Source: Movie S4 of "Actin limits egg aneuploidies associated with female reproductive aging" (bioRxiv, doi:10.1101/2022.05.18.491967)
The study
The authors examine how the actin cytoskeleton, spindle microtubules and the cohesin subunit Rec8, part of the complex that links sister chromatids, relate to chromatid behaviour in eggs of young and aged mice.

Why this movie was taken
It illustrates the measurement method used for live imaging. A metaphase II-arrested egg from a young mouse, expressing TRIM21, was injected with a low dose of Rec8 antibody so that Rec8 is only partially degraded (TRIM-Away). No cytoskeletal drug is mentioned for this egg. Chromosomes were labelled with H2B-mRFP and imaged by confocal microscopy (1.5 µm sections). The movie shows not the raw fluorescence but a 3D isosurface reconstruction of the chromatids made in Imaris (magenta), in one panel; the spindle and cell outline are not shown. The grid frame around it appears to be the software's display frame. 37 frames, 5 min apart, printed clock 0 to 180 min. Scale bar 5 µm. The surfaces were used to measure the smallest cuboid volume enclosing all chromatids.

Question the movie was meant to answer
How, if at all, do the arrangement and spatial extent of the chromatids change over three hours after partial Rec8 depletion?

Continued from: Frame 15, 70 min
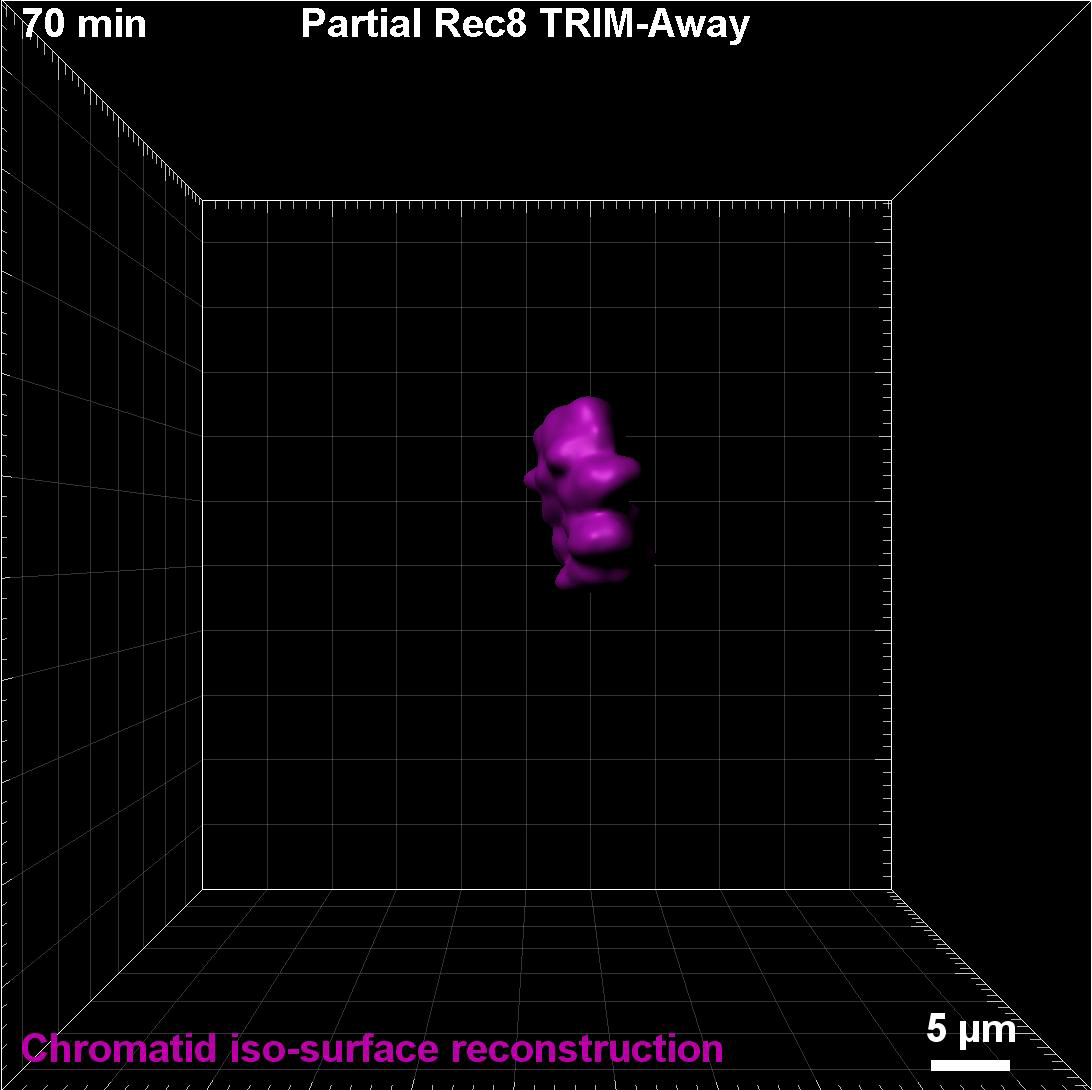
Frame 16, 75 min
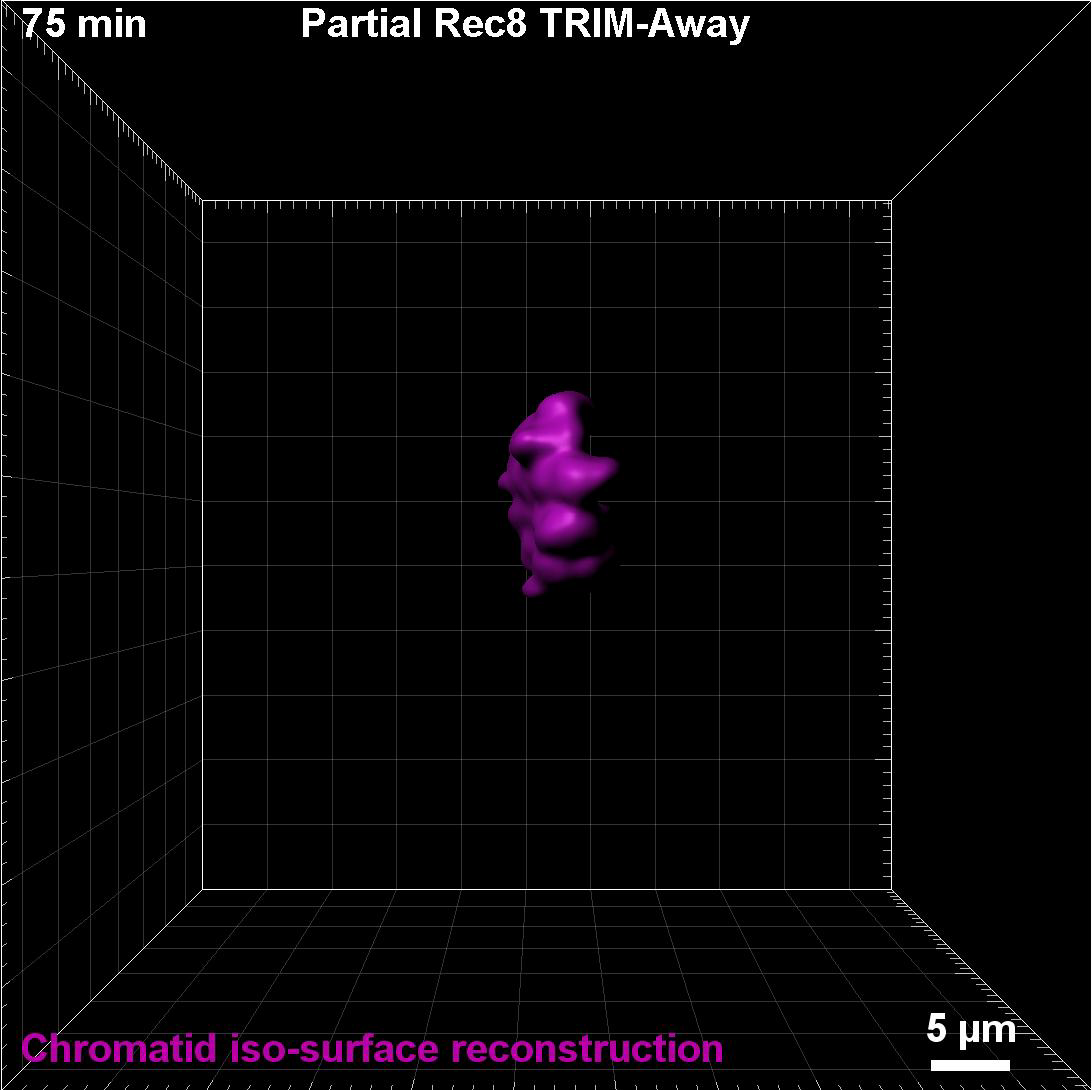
The chromatids still travel as one connected group, so residual Rec8 is probably still holding most sisters together. Their direction has reversed, however: the cap, side projection, opposite point and lower lobe all go back about 1.5 to 2 µm, undoing the sideways drift of the previous ten minutes. The egg outline in the fluorescence movie (Movie S3) shows no such reversal, so the spindle probably rocks or shuttles within the cytoplasm rather than migrating steadily. The faint body beside the cleft goes along, so it is probably part of the group or carried by the same spindle.

The group lengthens from about 12 to 13 µm, regaining the span it lost by 65 min while its width barely changes. That earlier shortening was therefore not lasting compaction.

Within the group, the pit opens into a groove reaching the flank, the side projection sharpens, and the lower lobe and ledge move nearly 1 µm toward it, while a small knob emerges below the ledge on a narrow neck. These uneven shifts could mean chromosomes are sliding against one another on weakened cohesion, but a tilt bringing deeper material into view fits too. The knob remains attached and is not a freed chromatid.

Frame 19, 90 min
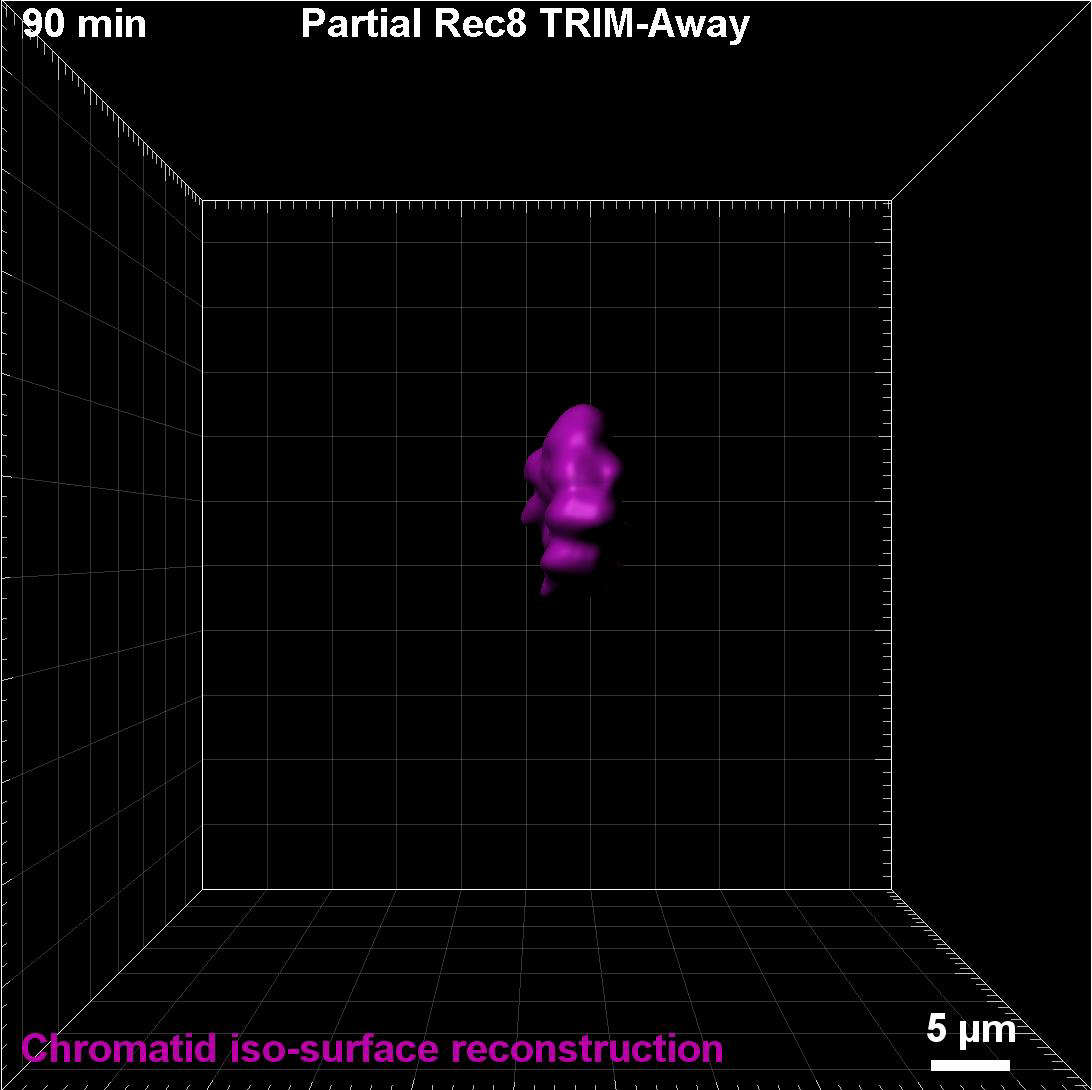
Halfway through the movie, the chromatids are still one connected plate, so residual Rec8 is probably still holding most sisters together. Their overall span slips from about 13 to 12 µm and the width from about 8 to 6.5 µm, but the width partly rebounds at 85 min. The plate also steps about 0.5 µm one way, slightly back, then about 1 µm forward again, as if the spindle were still jostling within the egg. This fits renewed tilting of the plate better than steady compaction, and nothing suggests two sets being drawn apart.

The relief keeps changing. The groove in the upper half opens further at 80 min, then fills by 90 min as the cap merges with the middle of the plate, while a gap remains above the lowest lobe. The pointed side projection gives way to a blunter bump, and two projections now stand on the opposite flank. Chromosomes may be shifting on weakened cohesion, though turning could expose the same shapes. The lower knob stays attached.

The faint body beside the cleft moves about 1 µm outward at 80 min, half of it shared with the plate, then disappears. In the fluorescence of this egg (Movie S3) a dim bulge joined to that flank occupies the place, so it is probably the edge of an attached chromosome.

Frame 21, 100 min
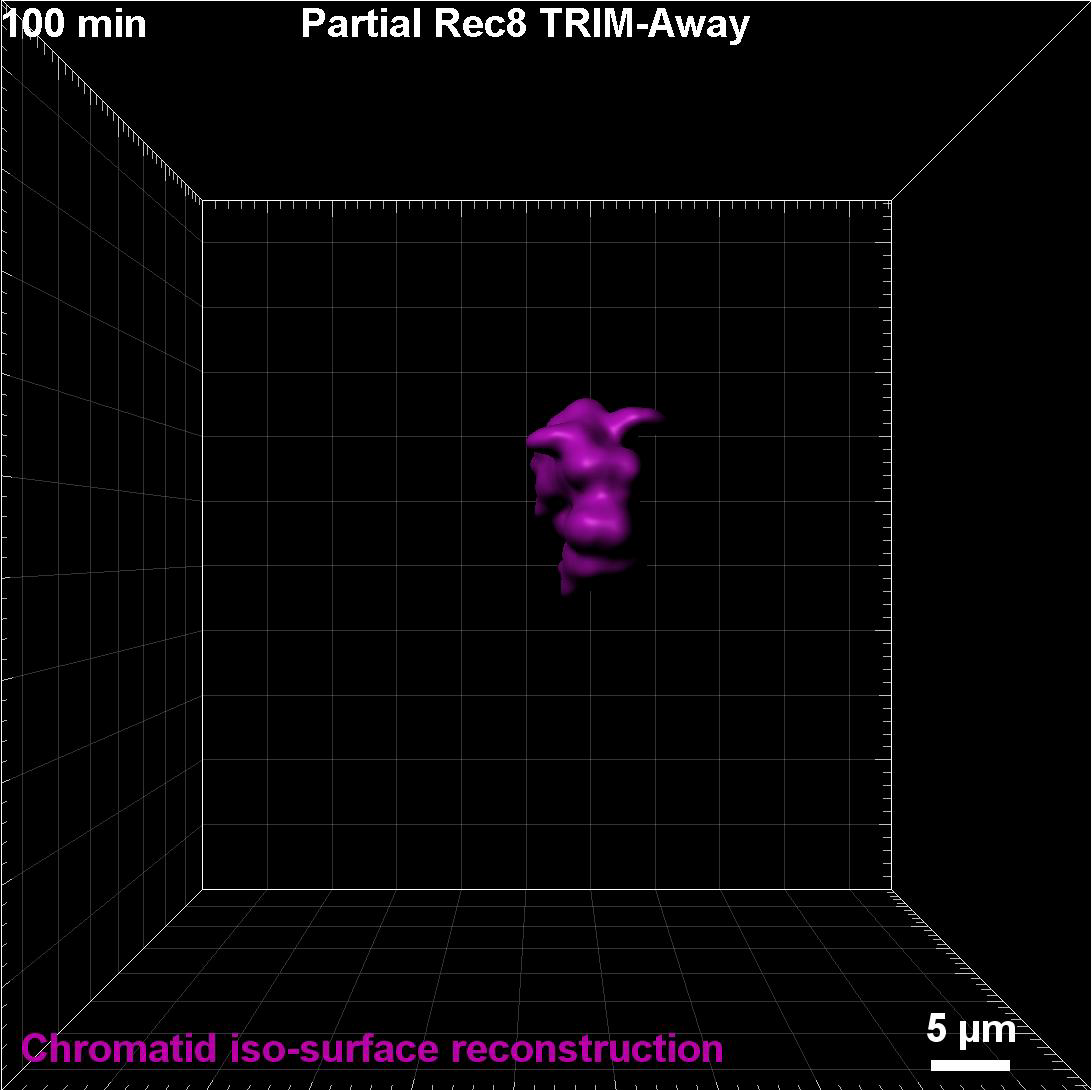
The plate's upper end is loosening for the first time in a way that plain drift or turning does not easily explain, though all the chromatids in view remain connected. The lower lobes and foot shift about 1 µm together, as before. A blunt projection emerges from the cap by 95 min, and by 100 min it is a slender curved arm, its tip having gained roughly 2.5 µm on the rest of the group. A second arm juts from the opposite flank by 100 min, above deeper material now set apart by a gap.

The group widens from about 6.5 to 8.5 µm while its length stays near 12 µm. Mouse chromosomes have their centromeres near one end, so these could be arms swinging outward, or sisters or whole chromosomes pulled toward opposite poles where cohesin is weakest. The second would need the spindle to run across the plate, which is unseen. Tilt may add to the widening, and the group was wider at 30 min, so lasting dispersal is not yet shown.

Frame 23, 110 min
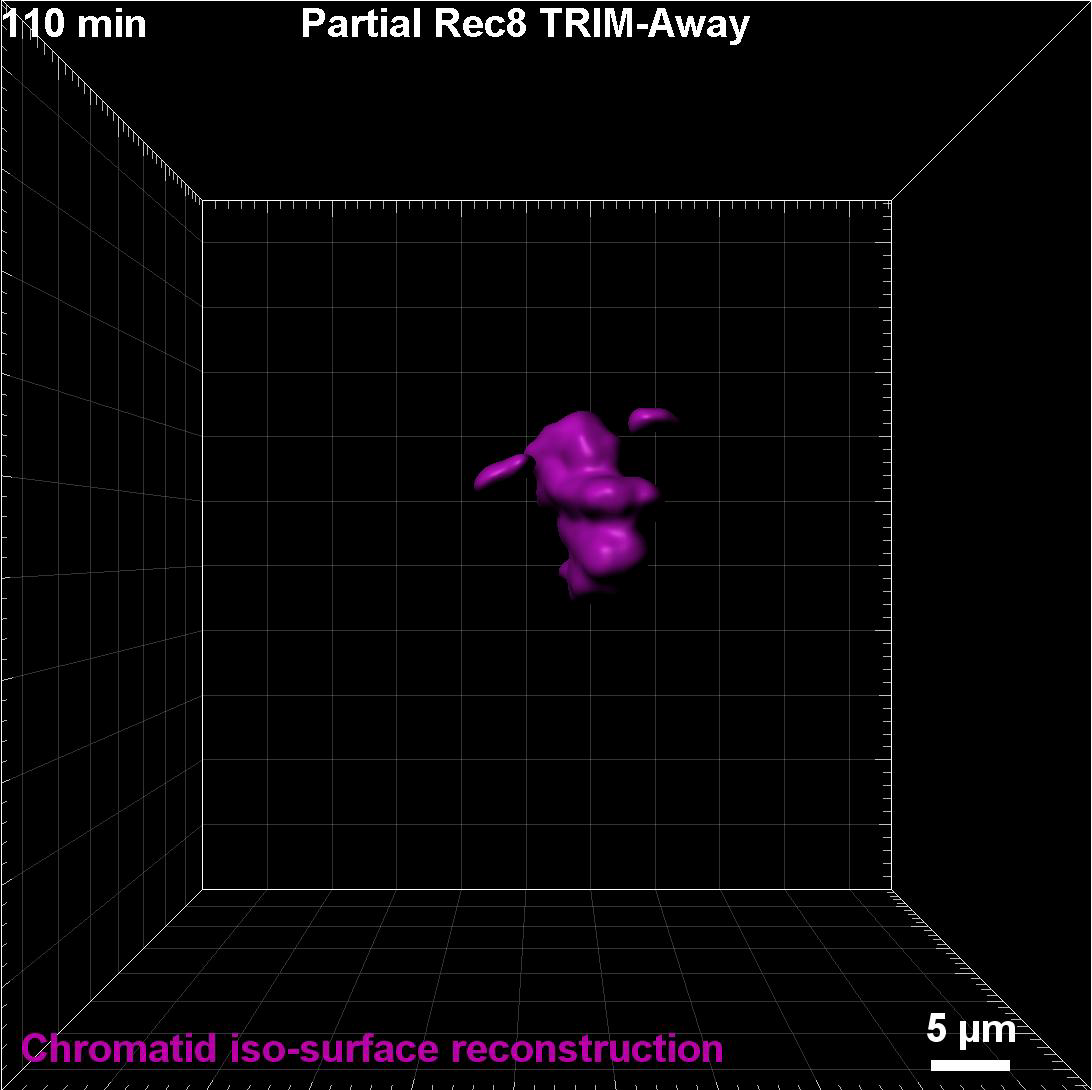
Individual chromatids or chromosomes now appear to be leaving the plate in opposite directions, while most of the chromatin stays massed together. The curved arm thins to a narrow neck by 105 min and by 110 min is a separate body about 3 µm long, its far tip advancing only about 1 µm. The opposite arm becomes a slender rod about 4 µm long, its tip sweeping roughly 4 µm outward and down until it touches the mass by little more than its inner end. The group's full width rises from about 8.5 to 13 µm, while its length changes little.

That weakens the idea of arms merely swinging and favours local cohesin failure, with microtubules probably pulling unpaired sisters toward opposite poles. The spindle would then run across the plate. Nothing shows that these two bodies are sisters of one pair, and threshold loss could hide a thin link. The bulk staying together argues against full anaphase, fitting partial Rec8 loss.

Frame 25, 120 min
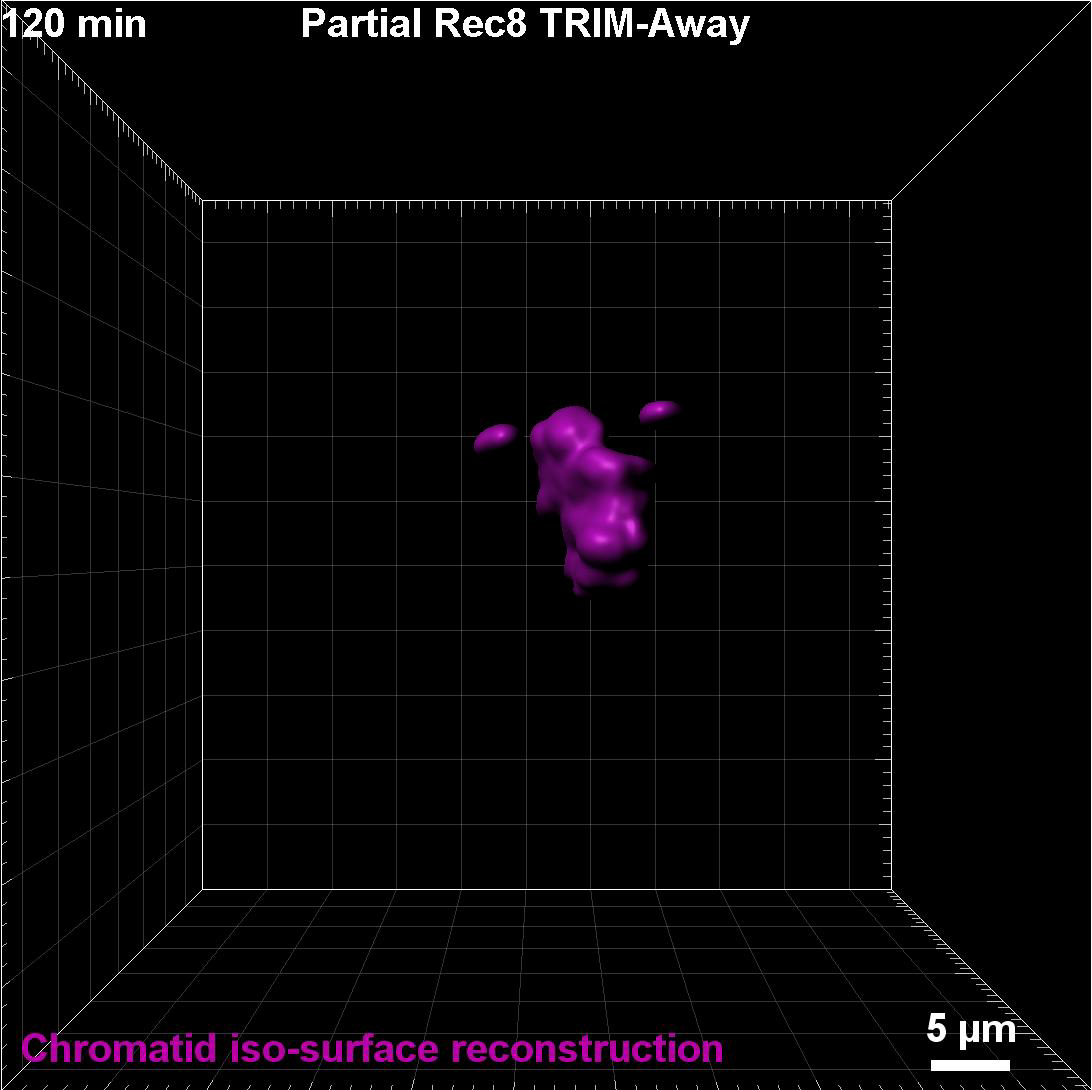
A second chromatid or chromosome has now come off the plate, and residual Rec8 probably still holds most of the others in one connected mass. The rod loses its thin contact by 115 min, leaving a gap of about 1.3 µm, so both bodies now stand alone on opposite flanks of the cap. The fluorescence movie of this egg (Movie S3) shows both gaps too, so they are not made by the surface fit. This strengthens the case for local cohesin failure over swinging arms, although links too faint to detect remain possible.

The two bodies do not continue steadily apart. Their outer ends span about 13 µm at 110 min, about 14 µm at 115 min and 13 µm again at 120 min. The rod mostly swings upward by about 2.5 µm and shortens in view, and its gap narrows again as the cap shifts. They therefore behave unlike anaphase sisters moving continuously poleward; probably microtubules still hold them in balance, though motion in depth is hidden.

A blunt projection on the opposite flank to the rod becomes a slender arm but stays attached, so further loosening is only possible.

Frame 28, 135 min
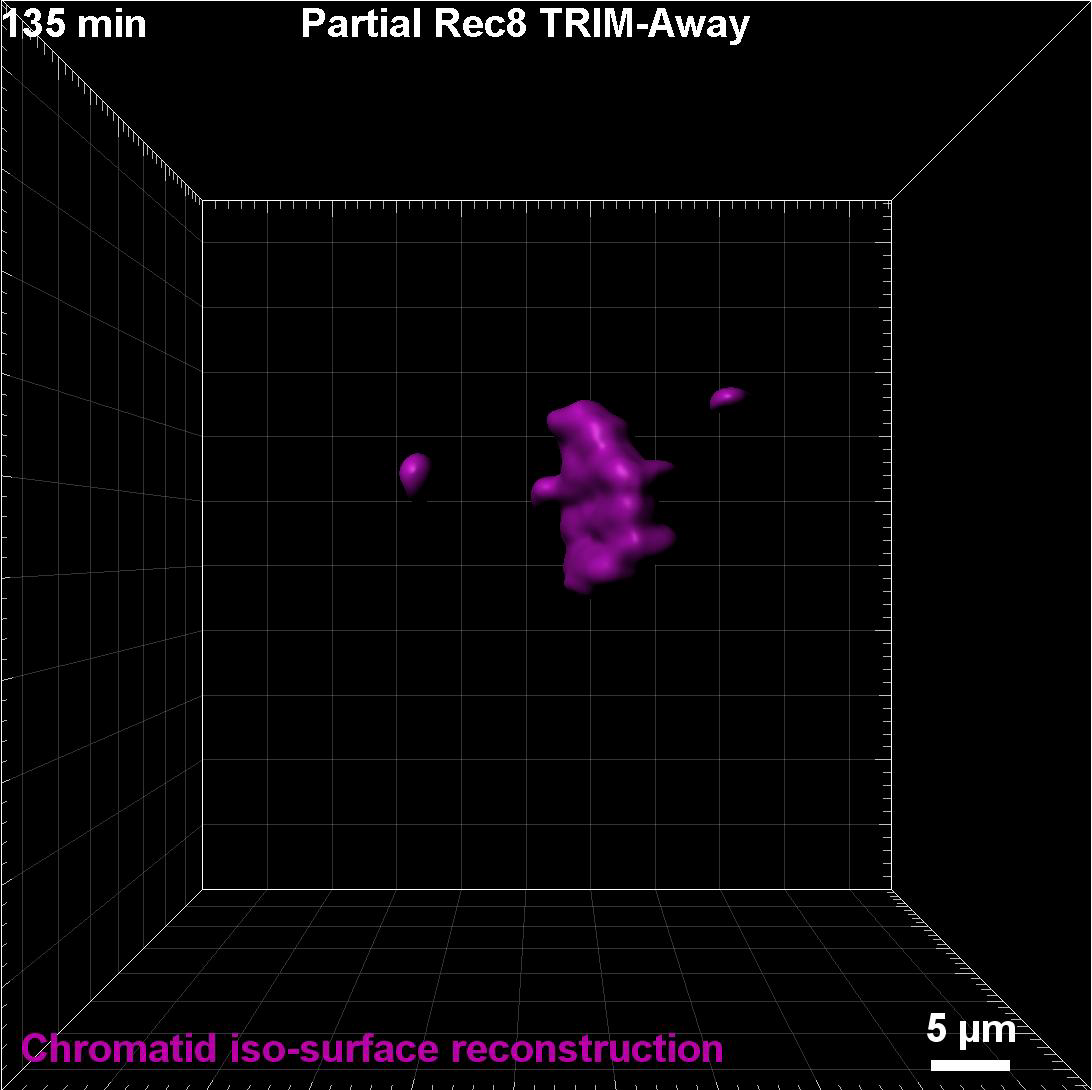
The two detached bodies have resumed moving apart, and they now look like chromatids being drawn toward opposite spindle poles. Their outer ends stay about 13 µm apart until 125 min, then reach roughly 18 µm at 130 min and 22.5 µm at 135 min. Each moves away from the main mass at about 0.5 µm/min, while that mass shifts only about 1 µm and stays about 12 µm long. For comparison, chromosomes in normal mouse anaphase II moved poleward at about 0.25 µm/min [PMC2664963], so the pull on these bodies is at least as effective. Drift cannot produce opposite movements; rotation might reveal separation hidden in depth, but directed pulling by microtubules seems likelier. This supports a spindle running across the plate and means the balance I proposed at 120 min was at most a pause.

Residual Rec8 probably still holds most sisters, since the bulk does not divide. Its edges are nevertheless fraying: a stub stands out from one flank by 125 min, and a blunt lower projection from the other by 135 min, beside the persistent slender arm. All remain attached, so they may be weakened pairs under tension or simply chromosome arms.

A few escapees thus widen the chromatids' extent far more than the bulk does.

